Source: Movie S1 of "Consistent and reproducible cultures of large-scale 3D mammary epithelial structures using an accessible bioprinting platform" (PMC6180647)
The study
The authors use a low-cost bioprinter with a fine glass needle to place small, counted groups of human breast epithelial cells at chosen positions inside already set collagen I gels. They vary the cell number and the distance between print sites and follow the cultures for days to weeks.

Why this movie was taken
It is a closer look at one spacing. MCF12A cells, an immortalized non-tumorigenic human breast line, were printed 500 µm apart in linear arrays (40 cells per site in the spacing series; the caption does not give the number). Each deposit grows into a cell cluster the authors call an organoid. Single greyscale transmitted-light view, with no fluorescent marker, 20×. Filming starts at day 7 after printing. The caption says 1 day, but the printed clock runs about 37 h; 223 frames, so about 10 min apart. Scale bar 100 µm.

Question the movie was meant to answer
How do the shape and position of printed organoids change over this period, and does this bear any relation to where their neighbours are?

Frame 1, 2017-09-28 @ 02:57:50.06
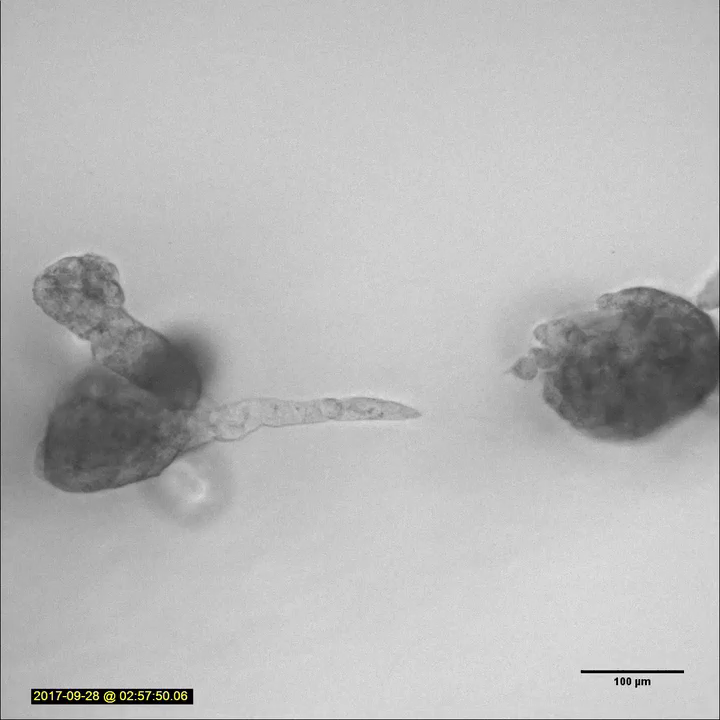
Two printed deposits of MCF12A cells have each grown into a compact, multicellular organoid in collagen I, with centres still about 500 µm apart as printed. Their dense bodies look dark because many cell layers absorb and scatter the light, so a lumen could not be ruled in or out. In such gels, epithelial cells hold together through cadherin junctions, grip fibrils through integrins and pull with actomyosin. Leading cells can then extend and remodel the matrix while followers stay attached, and the pulling can align collagen between neighbours, giving later cells a track. The fibrils are not resolved here.

By day 7 both organoids have already left the simple rounded state. The left one sends a slender cord of cells, roughly 230 µm long, toward its neighbour, with a tapered tip that suggests an invasive leader cell. The right one has loosened on the facing side, where rounded cells bulge out and the foremost bears a short point; about 85 µm of gel separates the two fronts. The left organoid also appears to carry a thick, blunt branch pointing away, so outgrowth is not exclusively neighbour-directed. The movie can test whether the fronts meet and the bodies then move together, though with one pair and no isolated control it cannot identify the guiding cue.

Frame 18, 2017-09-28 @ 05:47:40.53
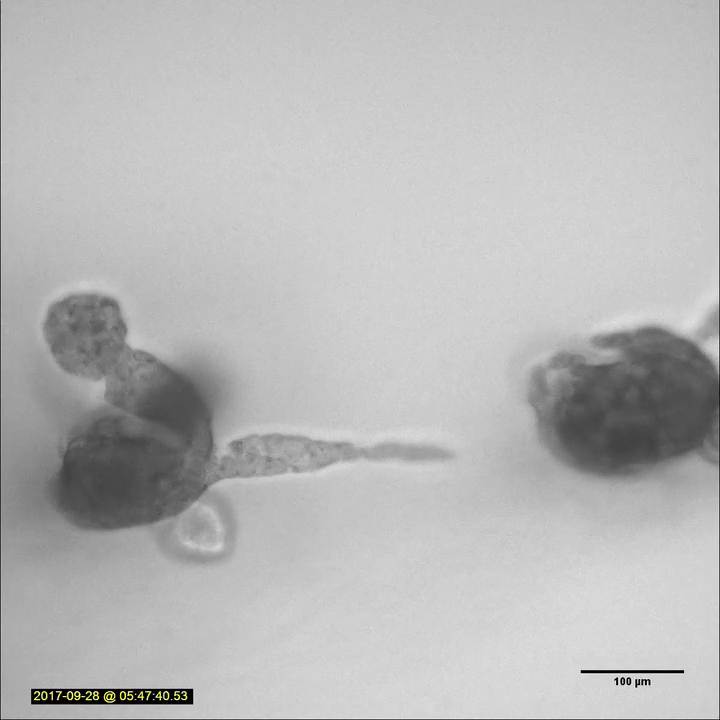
The left cord is still invading toward its neighbour: relative to its own body, its tip has gained roughly 20 µm in just under 3 h. The leading part drew out first, leaving a waist behind it, and is now long and narrow, while the followers have thickened into a spindle that narrows again at the body. Probably the leader's traction on collagen stretches the chain while junctions keep the followers attached; cell supply from the body is possible but not traceable.

The two organoids also come closer before any of their cells touch. Over and above the motion they share, the left body shifts toward its neighbour and the pair ends about 10–15 µm nearer. The cord lengthens meanwhile, so it is not reeling the other body in. Mutual traction through the collagen is a likely cause, since branches of human mammary organoids pull on the gel ahead of their tips (PMC8115695), but passive gel deformation would look the same, and changing focus makes the distance approximate.

The right organoid does not answer with an outgrowth. Its foremost cell loses its point, rounds and seems to rejoin the margin, perhaps through cortical tension and cell adhesion. About 70 µm of gel remains. The left organoid's away-facing branch rounds into a knob on a narrower neck without lengthening, suggesting compaction where no pointed leader is visible.

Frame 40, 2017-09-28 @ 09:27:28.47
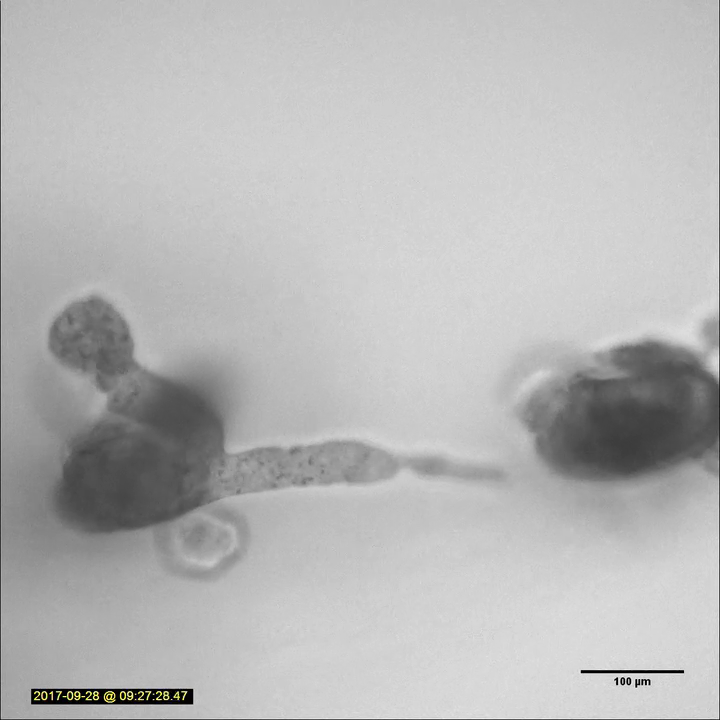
The left organoid's cord is now invading as a supplied column of cells, not just a stretched chain. Its tip gains about 45 µm in 3 h 40 min, fairly steadily and faster than before, while the slender leading part stays about 100 µm long, so the followers behind the waist keep pace. Instead of thinning, they widen into a nearly even column about 40 µm across, and the narrow neck at the body fills out. This weakens my emphasis on stretching: cells are probably moving in from the body, because division alone is unlikely to add so much in this time, although single cells cannot be traced.

The right organoid does respond a little after all. Its facing margin pushes out a blunt lobe by roughly 10 µm in the first hour or so, then stalls without a pointed leader. About 35 µm of gel still separates the fronts, and the bodies do not clearly draw any closer than before. The away-facing knob does not extend, so sustained outgrowth from the left organoid is confined to its neighbour-facing side.

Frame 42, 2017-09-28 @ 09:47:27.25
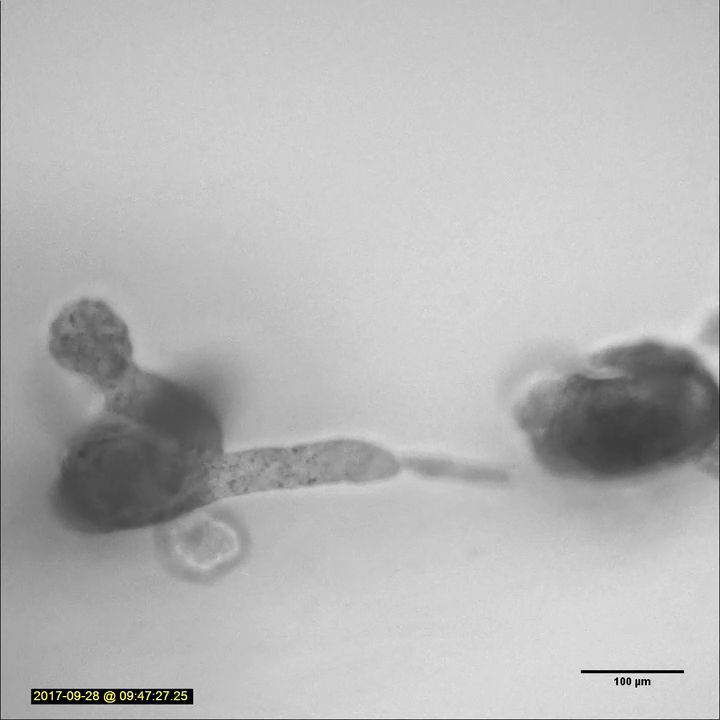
The left organoid keeps invading toward its neighbour at about the pace it had set. Its tip gains only about 3–5 µm in 20 min, close to the frame-to-frame drift of the field but consistent with the earlier 12 µm/h. The waist and the broad follower column stay essentially in place, so this small gain is at the slender leading part. Over so short an interval it cannot show whether the leader stretches ahead and the followers catch up later.

The right organoid's lower facing margin may lie a few micrometres closer, but its opposite side does not shift with it, so this is not evidence that the whole body is being pulled in. A slight cell spread or a change of focus could explain it. Roughly 25–30 µm of gel still separates the fronts and no contact is visible; any mechanical influence at this stage would probably have to pass through the collagen. The away-facing knob does not lengthen.

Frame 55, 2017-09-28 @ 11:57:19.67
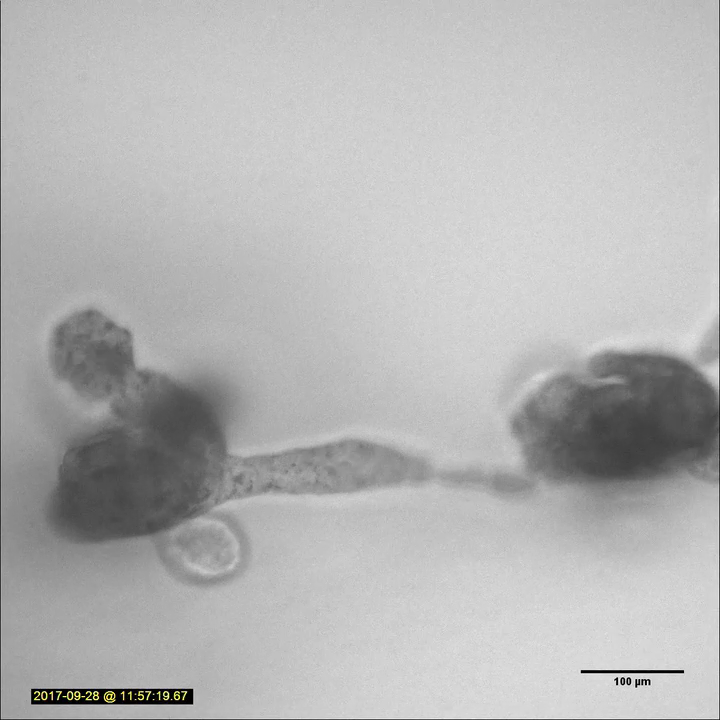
The left organoid's invading front has reached its neighbour, at least in projection. The tip gains roughly 20–25 µm in 2 h 10 min, close to its earlier pace, while the right organoid's lower facing margin fills out by 10–15 µm. Both sides close the gap, and from about 11:17 no clear gel separates them. A single focal plane cannot establish adhesion.

The followers also catch up: their column advances about 30 µm and changes from blunt to tapered, while the leading part shortens slightly. From about 10:57 to 11:37 the leading part looks separated from the column, then a thin link reappears with a thicker, probably cell-bearing tip ahead. A fine bridge passing out of focus or a brief detachment and rejoining could explain this.

The right organoid's internal cleft hardly shifts, so its advancing margin probably reflects local spreading or cell rearrangement, not whole-body traction. The away-facing knob still does not extend.

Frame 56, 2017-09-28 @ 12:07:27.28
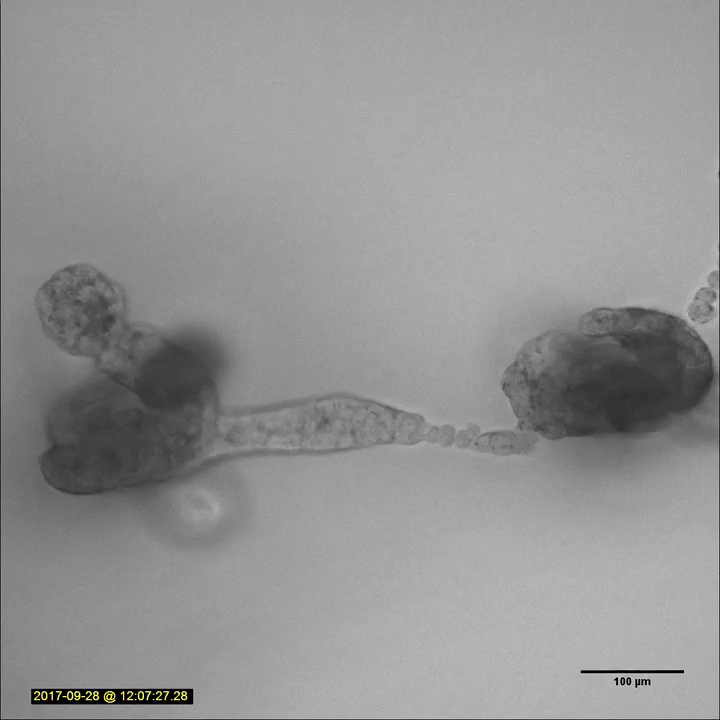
The cells probably changed little in these 10 minutes. The field shifted and was refocused, and this now shows how the left organoid's bridge is built. Behind the front, the leading part is a near single-file chain of small rounded units, about 15 µm each and probably cells, though blebs are possible. Ahead of them lies an elongated element about 45 µm long, perhaps one leader or a few cells. The followers form a smooth-edged column several cells wide, so loose strand-like invasion grades into cohesive collective invasion.

The beaded links make the earlier "detachment" more likely a fine bridge passing out of focus. The tip now abuts or overlaps the right organoid's lower facing margin, where cells bulge individually, but junctions cannot be confirmed. The apparent 10 µm gain is unreliable across the refocus.

I also correct the right organoid's "internal cleft": it looks like the groove beneath a multicellular lobe folded against the body. The away-facing knob is a rounded cell cluster on a cellular neck.

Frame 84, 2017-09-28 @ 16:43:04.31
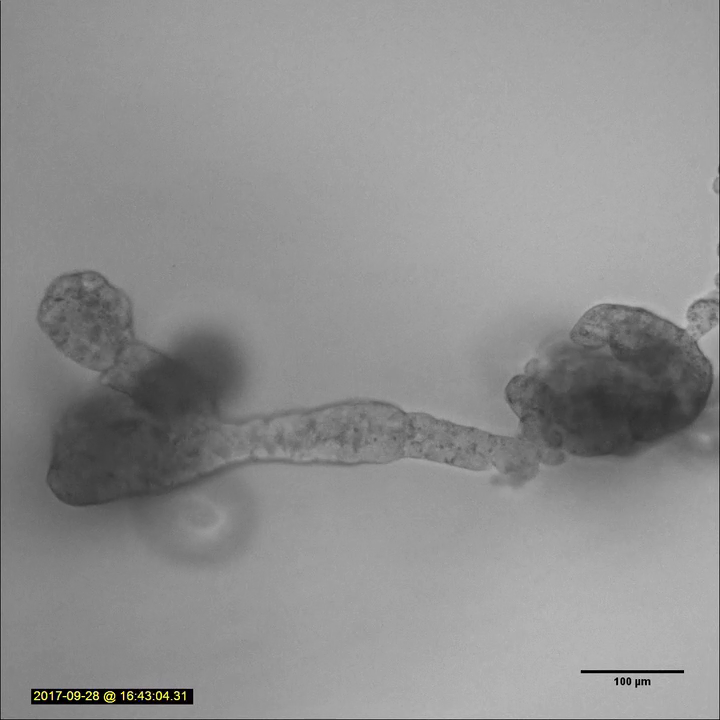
The left organoid's bridge is consolidating into a thick multicellular cord where it meets its neighbour. Within the first hour the beaded chain has become a more continuous strand, and by 15:53 it is broad almost to the contact. It now measures about 35–40 µm across there, and the follower column has also widened, while the tip has gained almost nothing. Followers probably keep arriving and pack in behind a front stalled against the other organoid. From about 14:27 the tip frays into small rounded units beside the contact, either cells slipping past or blebs.

The right organoid's facing margin loosens late, mostly after 15:13: rounded cells bulge out and some lie against the cord's tip, so the boundary is hard to place. Contact may be loosening local adhesion, but timing alone cannot show that. Its folded lobe thickens, and a beaded cell strand on its far side comes to abut it, at least in projection. The bodies have not clearly converged beyond drift, and the away-facing knob still does not extend.

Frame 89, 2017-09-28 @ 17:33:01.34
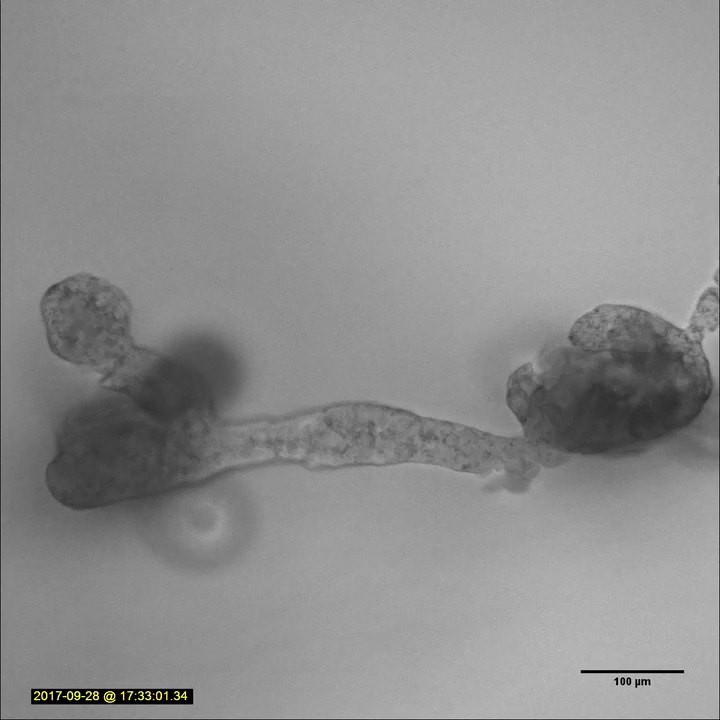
The left organoid's follower cells are still moving up a cord whose front is stalled. The shoulder where the thick column meets the narrower leading part advances about 15 µm in 50 min and smooths out, while the tip gains essentially nothing. The column is now widest just behind this shoulder and narrower nearer its own body, as if a packet of cells were travelling along it. This supports packing behind the contact better than stretching, though single cells cannot be traced.

The right organoid's facing margin tightens again. Mainly between 17:03 and 17:13, its bulging cells give way to a more continuous edge that reaches the cord, leaving one small lobe set off by a cleft. The cells may be re-adhering and spreading, but such an abrupt change could partly be focus. Either way, it weakens my suggestion that contact was loosening adhesion there. Rounded units persist beside the tip; the bodies have not measurably converged, and the away-facing knob does not extend.

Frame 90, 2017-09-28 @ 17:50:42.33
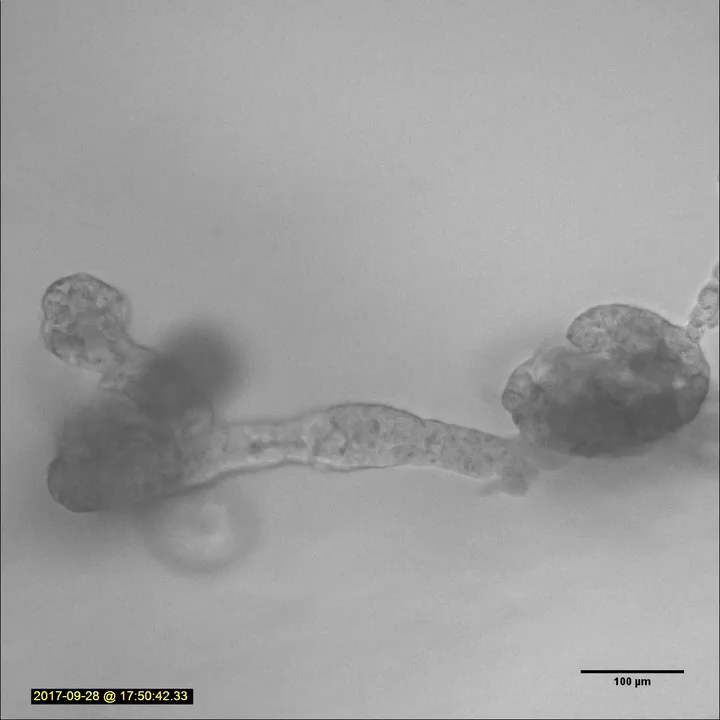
The cells probably changed little in these 18 minutes. The field was apparently refocused, with an irregular time step, so the new detail mostly reveals structure already present. The left organoid's cord keeps its length and outline, its shoulder does not advance measurably, and its front remains stalled against or over the neighbour. The cord now resolves as many cells packed within a smooth common edge, as expected of a cohesive multicellular strand. A dark axial line in its narrower part, near the left body, could be a seam between rows of cells; one plane cannot show whether any lumen is forming.

The right organoid's small facing lobe now runs continuously into the body, with individual rounded cells visible. Its cleft may have closed by re-adhesion, but it was more likely only a groove at another depth, so I would no longer treat it as a real separation. Rounded units persist beside the contact, the bodies have not converged, and the away-facing knob, clearly a cell cluster, does not extend.

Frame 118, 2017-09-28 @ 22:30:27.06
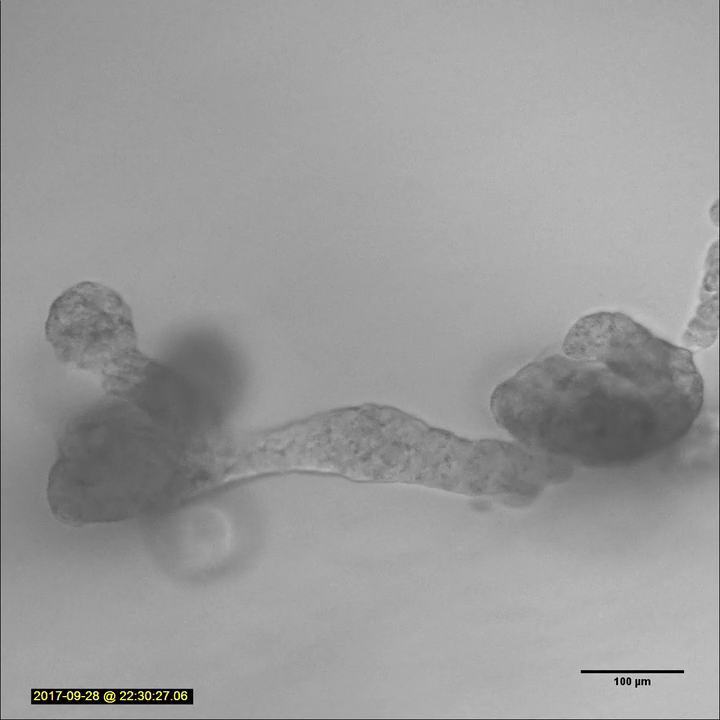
The left organoid is still feeding its cord, and the loose cells at its front are being gathered into a broader end. The distal cord widens from about 43 to 55 µm and the mid-column from about 60 to 75 µm, while the part near the left body thins. Cells therefore probably keep moving toward the contact faster than the body replaces them. From about 20:10 the separate rounded units become continuous with the cord, which now runs along or under its neighbour's lower margin. The outermost units gain little, so this is mostly consolidation. The organoid's outline stays distinct, so fusion is not shown. The axial seam is lost, giving no support for a lumen.

The right organoid compacts: by about 21:40 its individually bulging cells form a smoother margin, probably through junctional adhesion and cortical tension. That margin advances roughly 10–12 µm, and the far side shifts perhaps 5–10 µm the same way. This hints at some further approach to the left organoid, but compaction of the right body could account for it. The far-side strand now touches it only narrowly. The away-facing knob does not extend.

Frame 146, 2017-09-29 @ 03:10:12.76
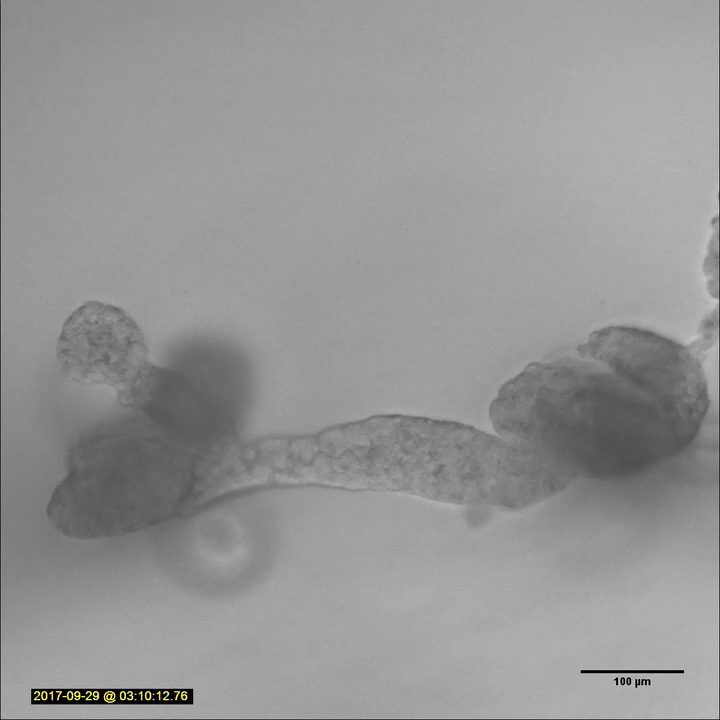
The left organoid keeps shifting cells along its cord toward the contact, turning that end into a broad, smooth, many-celled join. The distal cord widens from about 55 to 70 µm, the bulge's crest moves roughly 10 µm toward the neighbour beyond drift, and the loose front cells are now almost all within one outline. The mid-cord stays near 75 µm, so this is redistribution more than growth. Near the left body, packed rounded cells 15–20 µm across become visible, but refocusing may explain part of that. The cord's edge now fades into the right organoid's base, where merging and overlap look alike.

The right organoid's facing part becomes paler, with individual cells visible, so it may be thinning or spreading against the cord. From about 01:40 its folded lobe flattens along the body. Convergence remains within drift uncertainty. The away-facing knob rounds up and its neck shortens and narrows, drawing it roughly 10 µm toward the body, consistent with compaction.

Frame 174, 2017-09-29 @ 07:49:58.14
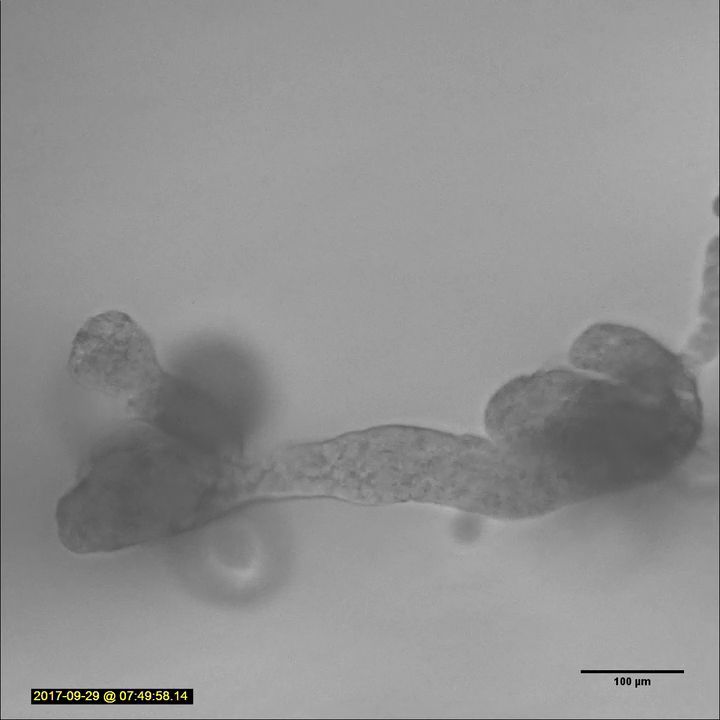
The two organoids draw together again, now with a cord joining them. The left body, with its knob, shifts about 10 µm toward its neighbour while both edges of the right body shift about 5 µm the opposite way, closing roughly 15 µm gradually over 4 h 40 min. Unlike the approach before contact, when the cord lengthened across open gel, the cord now shortens with the pair. It does so without buckling and keeps its 75 µm mid-width, which fits a cord under tension. Probably actomyosin contraction acts along the cord, now anchored at both ends, although shrinkage of the collagen between the bodies could contribute and force is not reported here.

The cord's lower edge now runs smoothly into the right organoid's base, losing its earlier notch. This supports a mechanical join over simple overlap, but does not prove shared junctions. The right organoid's facing part rounds and smooths again, and its folded lobe rounds up beside a clearer cleft, so my thinning and flattening readings were transient at most. The knob's neck broadens into a taper, with no further retraction relative to the body.

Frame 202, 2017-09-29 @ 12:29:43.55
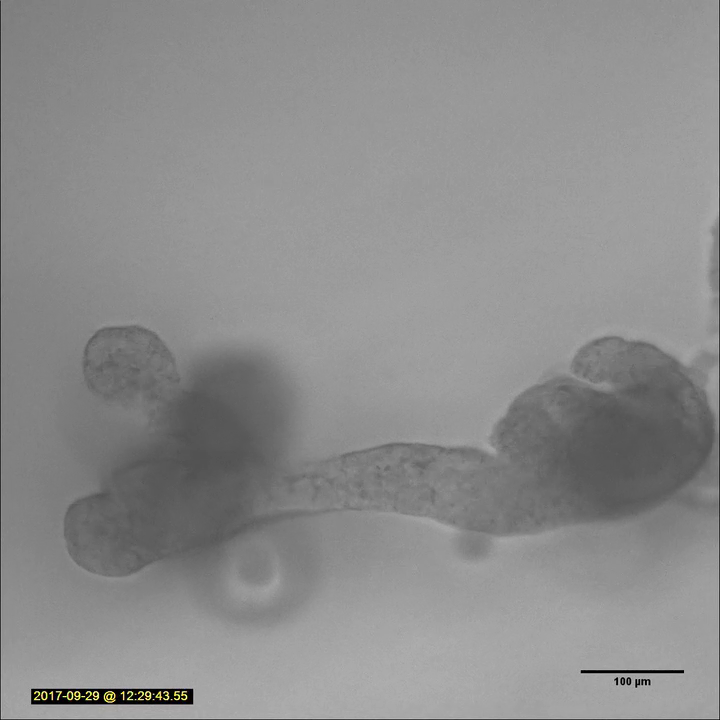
The convergence of the two organoids pauses: the distance between their outer ends is unchanged within error after discounting the field's drift, so the pulling inferred from the previous interval comes in episodes and is not continuous. The left organoid's deeper, blurred part does seem to shift toward its neighbour, but focus also changed, so I would not count that as traction.

The cord continues to remodel. Its mid-width falls from about 75 to 68 µm, mostly by 10:09, and its lower belly becomes a smooth concave edge, while the end at the right organoid stays at least as broad. Cells are probably still moving toward the join, with junctional tension smoothing the outline; passive stretching fits less well without lengthening. Pale gaps among the cord's cells come and go, giving no sign of a stable lumen.

Both outer lobes of the left organoid look rounder, and the away-facing knob does not extend. The right organoid keeps its cleft and folded lobe, so the pair remains bridged, not merged into one mass.

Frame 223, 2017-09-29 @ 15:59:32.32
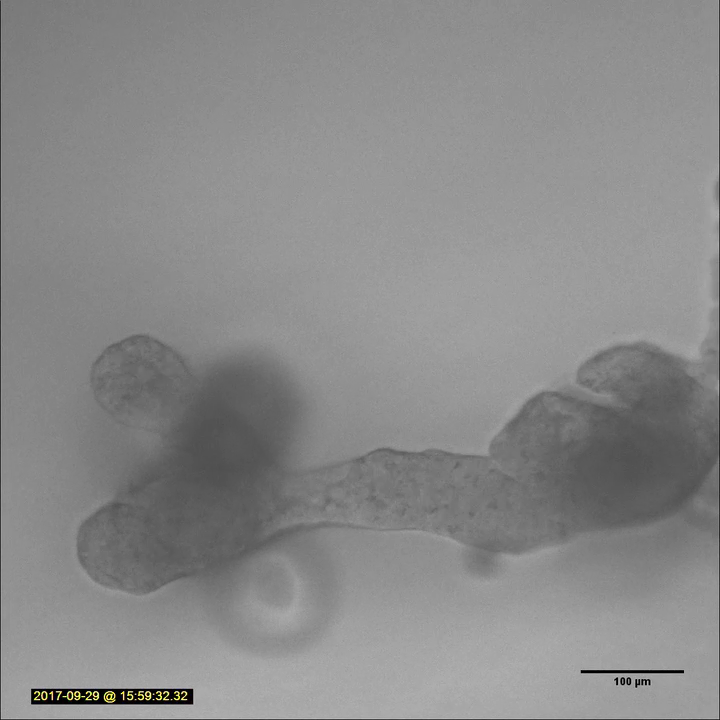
The cord between the two organoids is thickening again, rather than draining into the join. Its mid-width returns from about 68 to 75 µm, the part near the left body also broadens, and individual cells bump up along its previously smooth upper edge. Cell supply from the left body or local rearrangement could explain this, although focus may contribute. The earlier narrowing was therefore transient and weak evidence for net flow toward the join.

The right organoid spreads in both directions: its facing lobe leans a few micrometres over the cord, and its far side meets the neighbouring strand more broadly as it leaves the view. Adhesion there is unproven. Distances along the cord's lower side are unchanged after drift, so pulling together has not clearly resumed.

At the end, a cellular bridge joins the pair, with the cleft between lobes still present and the away-facing knob not extending. Sustained outgrowth from the left organoid went only toward its neighbour, but one pair cannot identify the cue.

